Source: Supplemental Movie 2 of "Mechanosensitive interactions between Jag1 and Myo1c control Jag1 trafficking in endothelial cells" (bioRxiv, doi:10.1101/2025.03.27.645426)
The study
The authors ask how the Notch ligand Jagged1 (Jag1), a surface membrane protein, is handled by human endothelial cells exposed to fluid shear stress, and which proteins near Jag1 are involved.

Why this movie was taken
It is one of three live recordings under shear (Movies 1-3); Movies 4 and 5 are static controls. The cells are human umbilical vein endothelial cells (HUVECs) transduced with lentiviral Jag1-eGFP, in a collagen IV-coated parallel-plate flow channel. No knockdown or drug is mentioned for this recording. Single panel, one widefield fluorescence channel (40x air objective), shown in grey: brighter means more Jag1-eGFP. Flow runs top to bottom. Shear was built up in 4 steps over the first 4 h of an imaging experiment to 1.8 Pa. One frame every 4 min; the printed clock runs from 00:00 to 12:00, read as hours:minutes. Bright outlier pixels were filtered out. Scale bar 20 µm according to the supplement.

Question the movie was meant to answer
Does the distribution of Jag1-eGFP within the cells change over time under shear, and if so how, and what do the cells themselves do?

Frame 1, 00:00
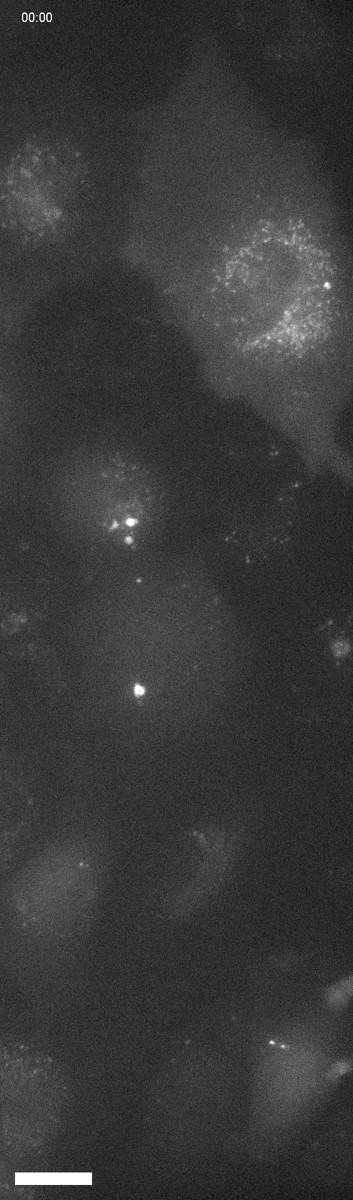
These are human endothelial cells on collagen IV, carrying a tagged copy of Jagged1, the transmembrane ligand that activates Notch on a neighbouring cell. Jag1 is made in the ER, passes through the Golgi and reaches the plasma membrane. From other work, it is then endocytosed, and either recycled or degraded in lysosomes; pulling on bound Notch also depends on ligand endocytosis [PMC11887331]. Each cell's pattern is therefore a balance between synthesis, delivery and uptake. The experiment asks whether flow, reaching 1.8 Pa, shifts that balance or polarises Jag1 along the flow axis, as endothelial cells adapt to shear.

At the start, most of the resolvable Jag1 is in intracellular vesicles. The strongest expresser, upstream, packs many fine puncta around a dim oval that is probably its nucleus, and they are already densest on the nucleus's downstream-lateral side. This fits Golgi, endosomes or lysosomes, which this single marker cannot separate. A fainter haze fills its broad, angular outline, probably surface and ER protein blurred together by widefield imaging. Neighbours express much less, as expected from uneven lentiviral transduction; some hold only a few large, intense spots, possibly lysosomes or aggregates. No cell shows Jag1 clearly gathered at its upstream or downstream edge or at a junction. The starting distribution is therefore perinuclear, already one-sided in the brightest cell, without a shared polarity.

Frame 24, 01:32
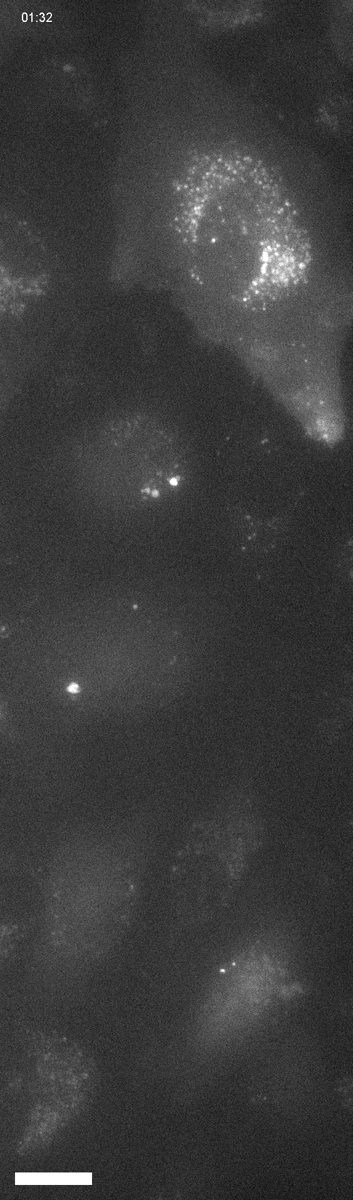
The strongest expresser is gathering its internal Jag1 into one patch beside its nucleus. Puncta that were denser on the downstream-lateral side from the start compact steadily, and by 01:16 they form a tight patch abutting the nucleus, although an arc of separate vesicles persists upstream. Meanwhile the nucleus shifts upstream and away from the patch's side, so by 01:32 the patch sits mainly on its lateral flank and only slightly downstream. Dynein-driven transport toward the centrosome and Golgi could do this; fresh Golgi output or recycling endosomes are equally possible.

This cell also changes shape: its downstream extension becomes a short, blunt tip, while the nucleus and vesicles shift upstream together by roughly 10 µm. Late in the interval Jag1-eGFP brightens at that tip as the broad upstream part dims. This could be Jag1 accumulating downstream, or a retracting, thicker tip holding more membrane in the light path.

Neighbours crawl in different directions, some upstream and some downstream, so they are motile but not yet aligned with flow. Their Jag1 shows no comparable tip enrichment, so a shared flow response is unproven.

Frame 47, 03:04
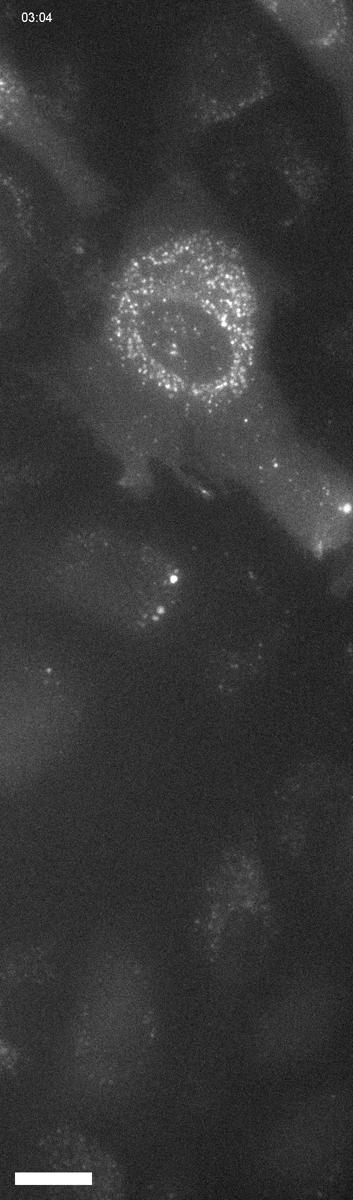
The strongest expresser disperses the Jag1 patch it had been compacting, so that polarity was transient. From about 01:48 the patch stretches along the nuclear flank, then spreads around the downstream side, and by 02:48 separate vesicles encircle the nucleus. At 03:04 the wider vesicle zone lies upstream of the nucleus. Probably the vesicles were released from a centrosome-near cluster or carried round as the nucleus turned or moved; without a centrosome or Golgi marker these remain guesses.

Meanwhile this cell reverses its earlier upstream shift, beginning around 02:00 while the patch is still distinct. One-sided Jag1 therefore precedes directed migration in this cell, though one example cannot show cause. Nucleus and vesicles travel roughly 25 µm downstream, a broad lamella with a ragged, spiky edge advances ahead, and the upstream part narrows like a retracting rear. The blunt tip re-spreads and its Jag1 cap becomes less distinct, favouring membrane thickness over stable downstream enrichment.

Most neighbours also move downstream, at unequal rates, while one lower cell goes upstream and sideways, so stage drift alone cannot explain it.

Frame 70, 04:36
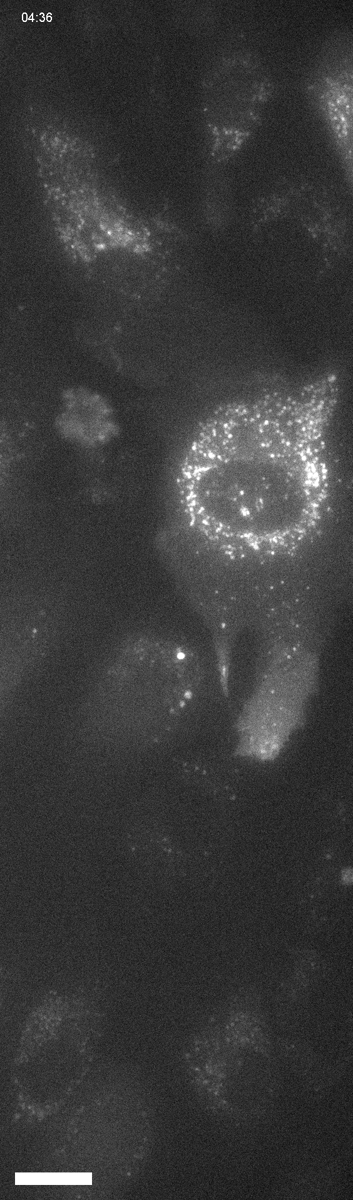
The strongest expresser is now migrating persistently with the flow: its nucleus travels roughly 40 µm downstream, with some sideways drift. The upstream body tapers from about 03:36 into a tail filled with Jag1 vesicles, so most vesicles now trail the nucleus, though a ring remains around it. Probably the vesicle-bearing cytoplasm is being reshaped as the nucleus advances; selective transport upstream is also possible. By 04:36 vesicles crowd one nuclear flank near the tail, too recently to call a new cluster stable.

The front lamella narrows and splits into a thin spike and a blunt tip. Jag1 haze brightens in that tip while it still advances, so retraction alone, as I suggested earlier, cannot explain such a cap; thicker or folded membrane still could.

Neighbours show no common Jag1 polarity: vesicles lie upstream of the nucleus in some and downstream in an upper cell. That cell barely shifts and a lower one moves mainly sideways, ruling out pure stage drift. A faint lobed body, possibly a blebbing cell or fragment, also appears.

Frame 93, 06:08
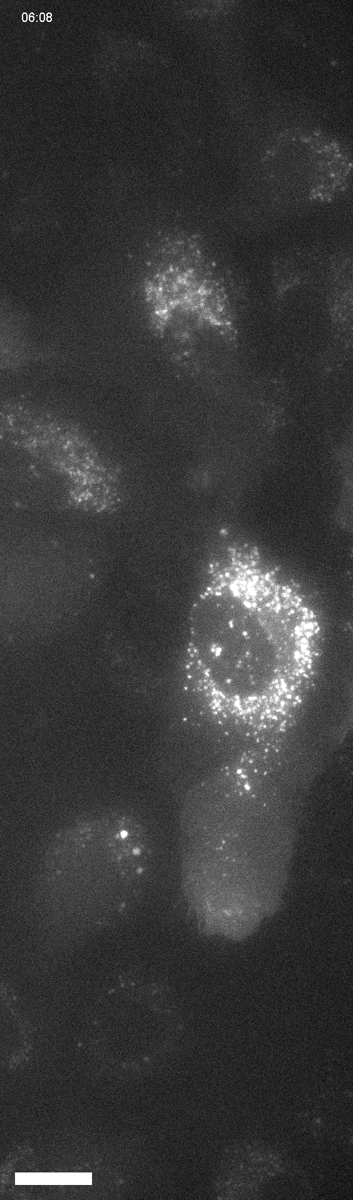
The strongest expresser keeps migrating with the flow: its nucleus travels roughly 40 µm downstream while turning from lying across the flow to a rounder profile, slightly longer along it. The spike shortens and is gone by about 04:44, and the tail shortens into a stub. Tail vesicles pack in behind the nucleus as its rear retracts, supporting reshaping over selective upstream transport. The flank cluster persists, a second one forms on the upstream side, and by 06:08 the two are nearly joined.

Yet vesicles also enter the stalk from about 04:48, in a file trailing into the lamella, so Jag1 traffic is not purely rearward. The front stays narrow until about 05:28, with bright tip haze, then spreads and dims, favouring membrane thickness over Jag1 accumulation.

Neighbours still differ. One upper cell compacts its vesicles upstream of its nucleus; another's shift from downstream to lateral. A lower cell carries the same few intense spots downstream, consistent with long-lived lysosomes or aggregates. Most cells move downstream at unequal rates, suggesting biased migration with variable Jag1 polarity.

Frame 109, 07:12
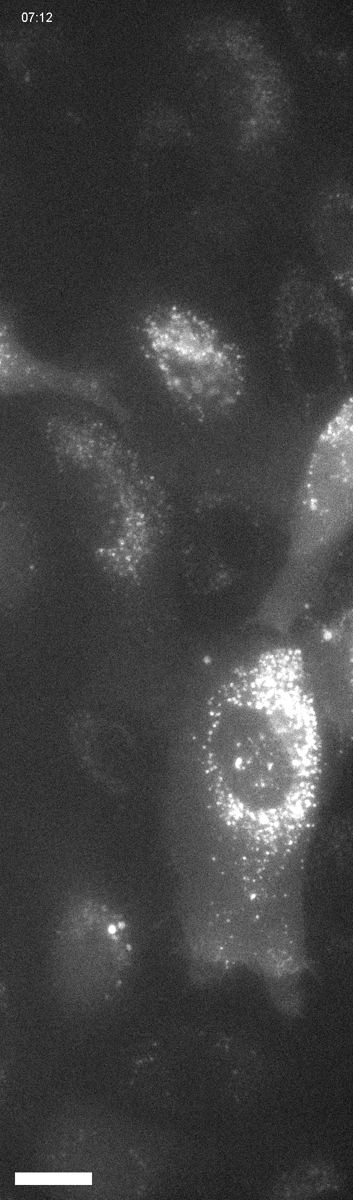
The strongest expresser keeps migrating with the flow, but its body now catches up with its front. The nucleus advances roughly 30 µm, the remaining tail is drawn in, and the narrow stalk widens into a broad lamella. That front stays smooth until about 06:28, then turns ragged and splits into lobes. More vesicles scatter through the lamella, some reaching near its edge, probably by microtubule transport, though no strong Jag1 cap forms.

The two perinuclear clusters merge into a crescent upstream and along one flank, its most lasting asymmetry so far. It encloses a smooth, vesicle-poor haze beside the nucleus, possibly Golgi or ER. Rear compression could also produce it.

From about 06:28 a neighbour enters with a hazy process that nears this cell's rear; no Jag1 gathers where they approach. Another extends a process across the flow.

Other cells also move downstream, unequally, so shared drift may contribute. The upper cell compacts, and the lower one keeps its intense spots.

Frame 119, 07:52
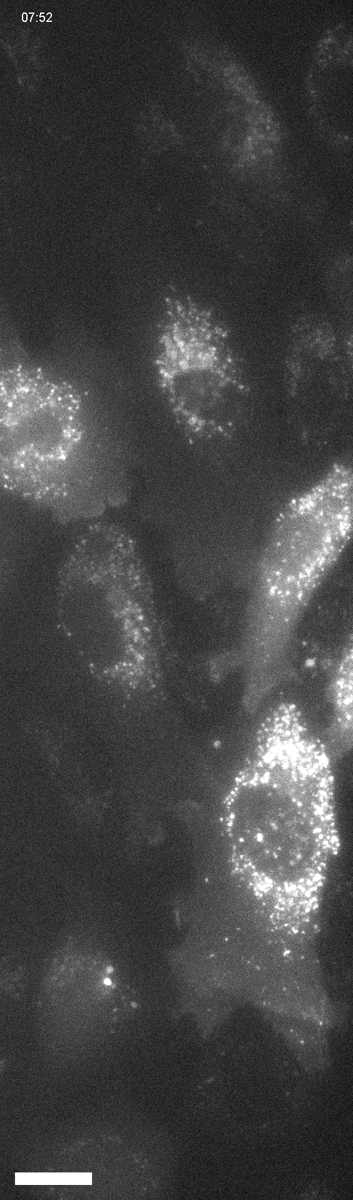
The strongest expresser keeps migrating with the flow: its nucleus advances roughly 20 µm, slightly more than the front. The front divides into two corners around a deepening notch, consistent with uneven protrusion. Meanwhile the rear tapers, and its Jag1 crescent becomes a dense, cone-shaped cap upstream of the nucleus, though vesicles still surround the nucleus and a few scatter through the lamella. This extends the rearward bias, but squeezing of vesicle-bearing cytoplasm by the narrowing rear could explain it without Jag1-specific transport.

An upper neighbour develops a similar arrangement: its vesicles come to lie mostly upstream as its nucleus emerges downstream. Other cells differ. The one that had reached across the flow brings in a body with vesicles ringing its nucleus, and its process broadens into a ruffled, downstream-facing lamella. Another keeps vesicles along one flank.

The neighbour behind the strongest expresser approaches closely with a hazy, vesicle-poor process, without visible Jag1 recruitment there. The uppermost cell moves much less, so shared drift can account for only part of the downstream movement.

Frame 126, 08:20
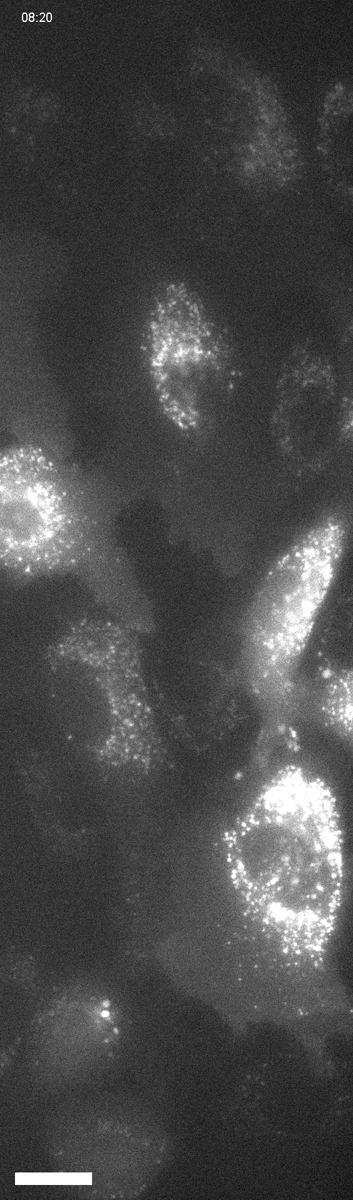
The strongest expresser slows: its nucleus advances only about 8 µm with the flow, while its vesicle-rich rear draws in roughly 15 µm. Jag1 vesicles therefore pack into a denser upstream cap, which again fits rear compression, although directed transport toward a centrosome or Golgi could contribute. Its lamella spreads sideways with a ragged front but no Jag1 cap.

The neighbour behind it moves faster, closing the gap as its process narrows to a neck at this cell's rear. A small cluster of bright puncta comes to sit between the two: at 07:56 it pinches off from the rear tip of the strongest expresser and is left behind as that rear retracts. It is therefore most likely a retraction remnant, although it ends up beside the neighbour's process, so contact could help to hold it there.

The cell with the ruffled lamella advances about 20 µm and replaces that front with an oblique, downstream process, while its vesicles cluster on the nucleus's upstream-lateral flank. Another neighbour keeps its lateral crescent while moving a similar distance. The upper cell stays nearly still yet keeps most vesicles upstream, so that bias does not require ongoing downstream movement.

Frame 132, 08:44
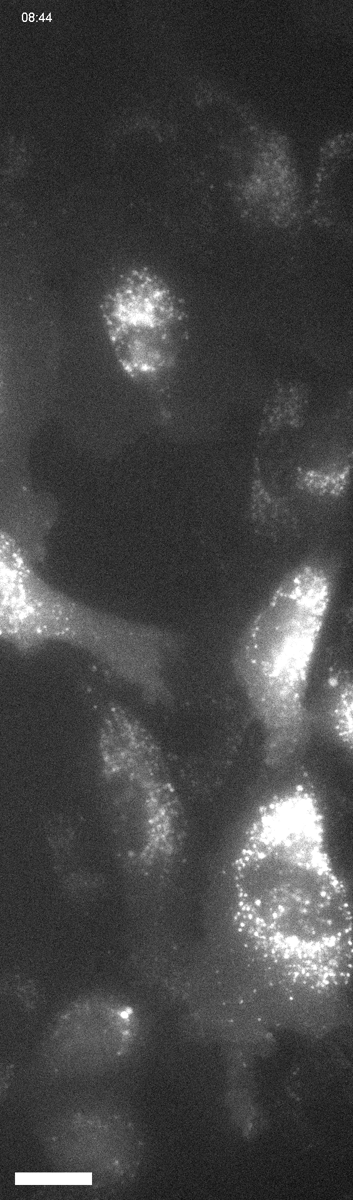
The strongest expresser resumes faster migration with the flow: its nucleus advances roughly 12 µm. Its broad lamella recedes in places, while from about 08:32 one lobe grows into a narrow, vesicle-poor process pointing downstream. Its dense upstream Jag1 cap persists without a front cap. The puncta between it and the neighbour behind largely disappear or join this cell's rear, favouring retracting remnants over stable contact-associated Jag1.

The upper cell now reverses. Its downstream lamella withdraws, and the vesicle-bearing body shortens and shifts about 10 µm upstream and sideways. Its vesicles stay mostly upstream, now on the leading side, so trailing behind a moving nucleus cannot explain every upstream bias; contraction of the cell or centrosome position could.

The cell with the oblique process moves almost 20 µm downstream, partly out of view, swinging that process across the flow as vesicles enter its base. The crescent-bearing neighbour advances over 20 µm and narrows along the flow. Migration and Jag1 polarity therefore remain cell-specific.

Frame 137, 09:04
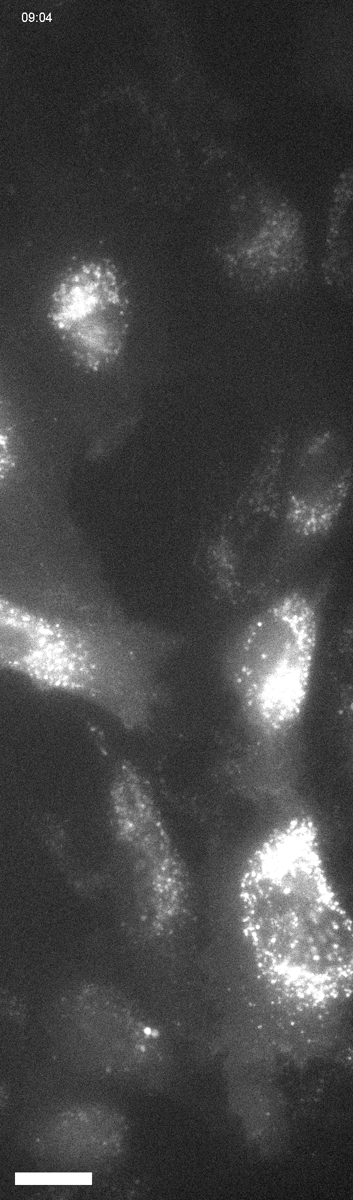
The neighbour behind the strongest expresser now concentrates Jag1 downstream of its nucleus: its dense flank cluster shifts toward the front, and by 09:00 the nucleus lies upstream of it. Nuclear movement or rotation, centrosome repositioning or vesicle transport could each do this. Its process loses brightness near the strongest expresser's rear, with no Jag1 gathering there.

The strongest expresser slows, its nucleus advancing only about 5 µm. Its upstream cap persists while a dense downstream arc sharpens, weakening its rearward bias; the vesicle-poor front process widens.

The upper cell, rounded and compact, crawls about 14 µm across the flow, with Jag1 on its upstream-leading flank. The cell with the transverse process advances into it with vesicles ahead of its nucleus. Another cell's dim lamella spreads up to it without visible Jag1 recruitment. The crescent-bearing neighbour moves about 17 µm downstream, leaving a thin, punctate trail, probably a retraction fibre. Jag1 clusters thus face opposite ways in neighbouring cells under the same flow, arguing against one fixed flow-directed polarity.

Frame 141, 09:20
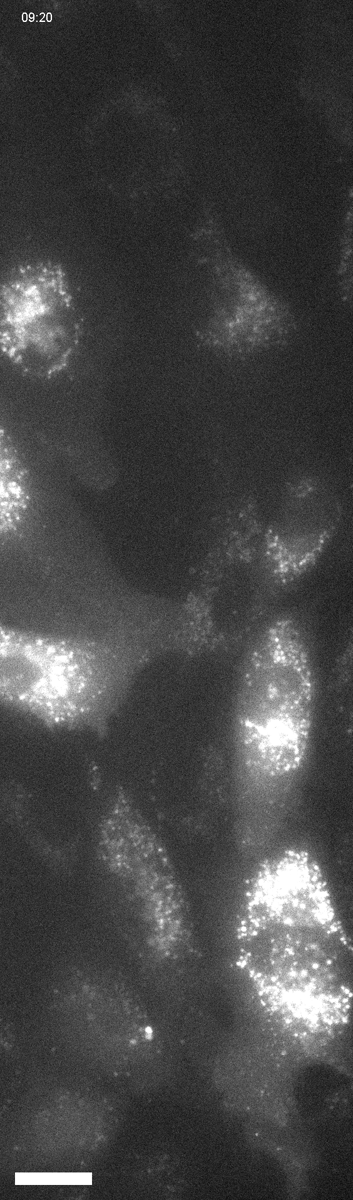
The neighbour behind the strongest expresser keeps its Jag1 downstream of the nucleus as it moves about 9 µm with the flow: the broad patch tightens into a dense band beside the nucleus. A smaller cell upstream of it likewise carries a downstream crescent. Centrosome or Golgi position could explain both, but so could nuclear displacement.

The strongest expresser advances about 8 µm. Its downstream arc thickens while the upstream cap persists, so its Jag1 is now bipolar; its front process widens, then narrows and bends, without a lasting edge cap.

The upper cell crawls another 12 µm across the flow, its cluster loosening as vesicles encircle a clearer nucleus, probably as it flattens. The cell with the transverse process withdraws its broad front, and its vesicles stay compact. A dim lamella tapers toward a faint, vesicle-bearing cell, with no obvious Jag1 gathering where they meet.

The lower cell's intense spots barely move, so the other cells' displacements are real migration.

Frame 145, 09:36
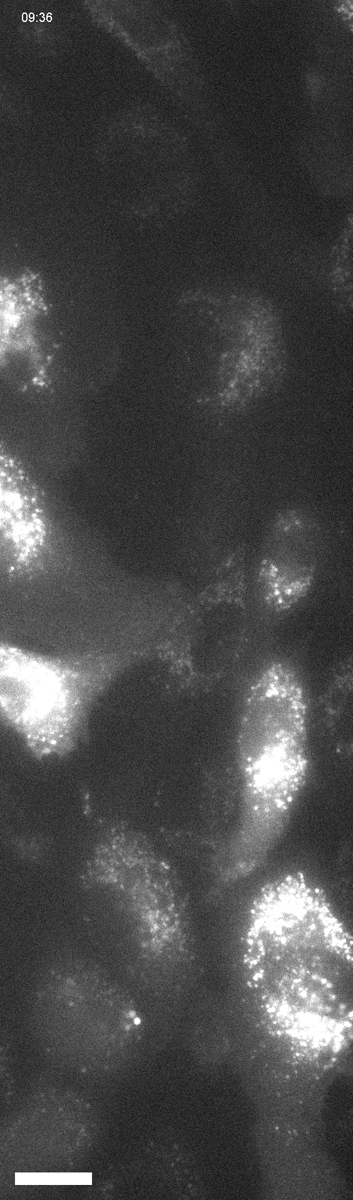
The neighbour behind the strongest expresser appears to be steering around it rather than pushing into its rear. As its nucleus moves about 9 µm with the flow, its broad process narrows and veers to the other cell's flank. The tip brightens briefly from about 09:28 to 09:32 and ends as a tapered stalk. Contact-guided redirection is possible, but simple retraction would look similar. Its dense Jag1 band stays downstream of the nucleus; the small cell upstream also keeps its downstream crescent.

The strongest expresser advances about 7 µm with both Jag1 poles intact, so its bipolar arrangement survives movement. Its front process straightens, holding only scattered vesicles.

The cell with the transverse process compacts and slims its front; its body brightens, probably because it thickens rather than gains Jag1. A fainter upper cell moves about 12 µm downstream as its vesicles form a lateral crescent around an emerging nucleus. The crescent-bearing neighbour shortens as its rear draws in. Perinuclear Jag1 thus remains cell-specific.

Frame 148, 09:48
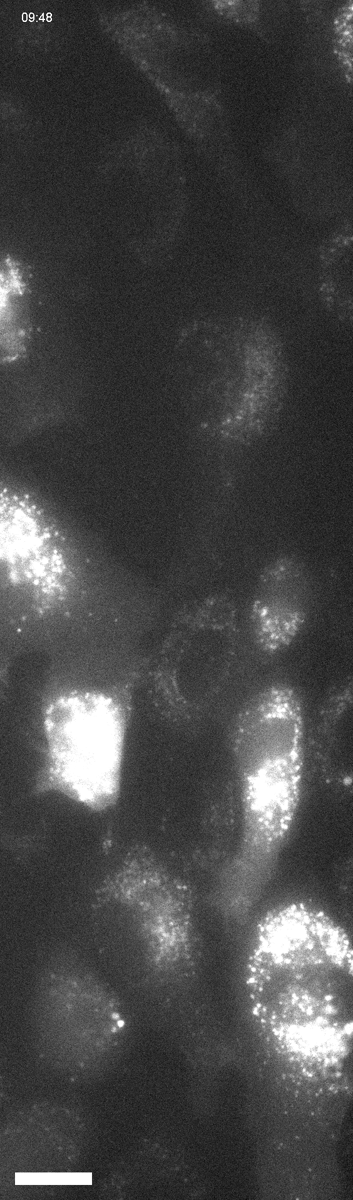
The compact, very bright cell just downstream of the dim lamella, probably the one I called the cell with the transverse process, lets go sideways and crawls fastest, about 17 µm diagonally with and across the flow. Its edge ruffles at 09:40, its lateral process withdraws by 09:44, and it ends as an angular block with short corner spikes, consistent with strong contraction at remaining adhesions. Jag1 saturates the signal here, so thickening cannot be separated from extra protein. Mitotic rounding is possible, but the outline is not round. The faint cell it had reached toward now shows vesicles ringing a clearer nucleus, without visible Jag1 gathering between them.

The strongest expresser moves about 7 µm with the flow, its two Jag1 poles still separated by a dim nuclear zone. The neighbour behind advances similarly, its Jag1 band still downstream; its stalk broadens and extends along the other cell's flank, favouring redirection over the simple retraction I considered. The lower cell's intense spots shift sideways instead, so shared drift cannot explain these movements.

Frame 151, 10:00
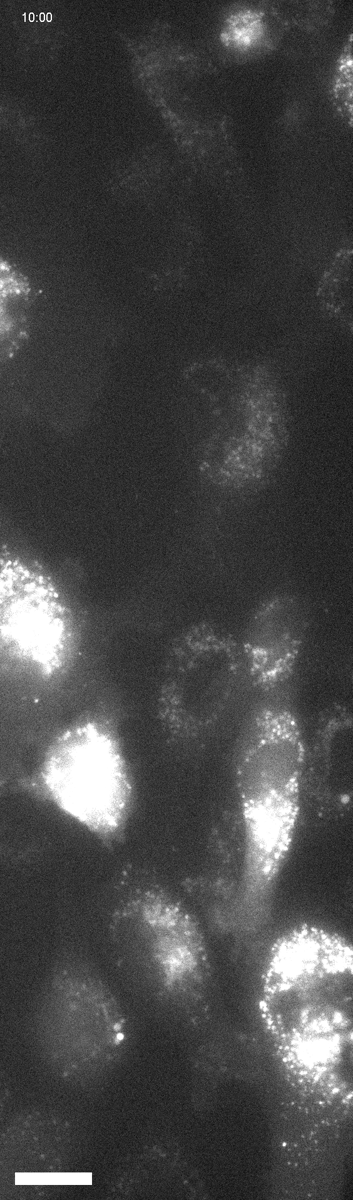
The bright cell behind the compact one is now the fastest, moving about 17 µm with the flow but slowing with each frame. Its vesicles pack into a denser mass at the downstream side as the flank of its dim lamella draws in, as expected if the cell shortens and thickens. An isolated vesicle ahead keeps pace, so it is probably carried with the advancing cell rather than transported independently.

The compact cell slows to about 8 µm and changes from a block to a teardrop with one lateral spike, which favours contraction around a remaining adhesion over mitotic rounding. The gap between these two cells roughly halves, without visible Jag1 gathering there.

The strongest expresser and the neighbour behind it each advance about 8 µm, keeping bipolar and downstream Jag1, respectively. That neighbour's stalk tip brightens briefly at 09:52, then fades as the body catches up, so no stable tip pool forms. The small cell's downstream crescent loosens. The lower cell barely moves, again excluding shared drift.

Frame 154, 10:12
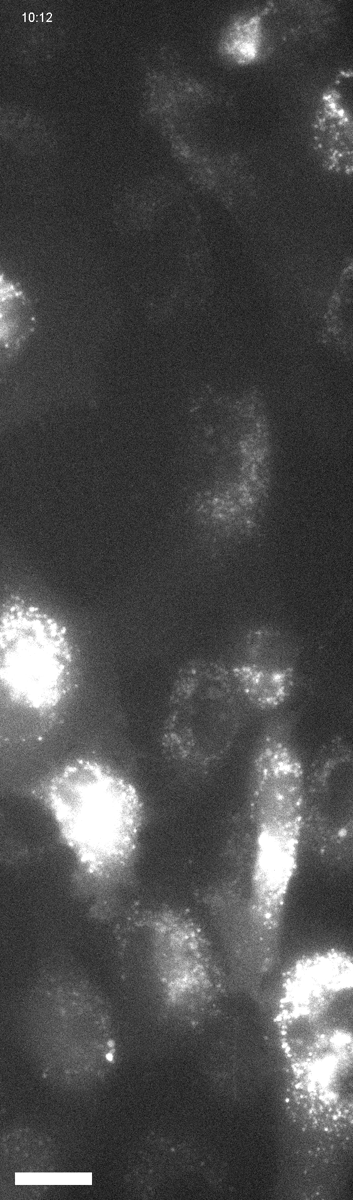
The compact cell re-spreads instead of dividing. A short downstream fringe at 10:04 becomes a vesicle-poor process reaching close to the cell ahead by 10:12, while its body follows about 10 µm and the lateral spike fades. A dimmer zone, probably the nucleus, emerges upstream, leaving the saturated Jag1 mass downstream; this further weakens mitotic rounding and suggests flattening or nuclear displacement. No Jag1 gathers near the contact.

The neighbour behind the strongest expresser pushes its front roughly 17 µm along that cell's flank, fastest at first, twice as far as its body moves. It narrows, keeps its Jag1 band downstream, and a few vesicles enter the stalk, supporting active protrusion.

The small cell's crescent tightens again into a downstream band, so its loosening was transient. The fainter upper cell's crescent wraps its lateral and downstream sides. Several cells now share a downstream bias, but the strongest expresser stays bipolar and another keeps a ring, so it is not universal.

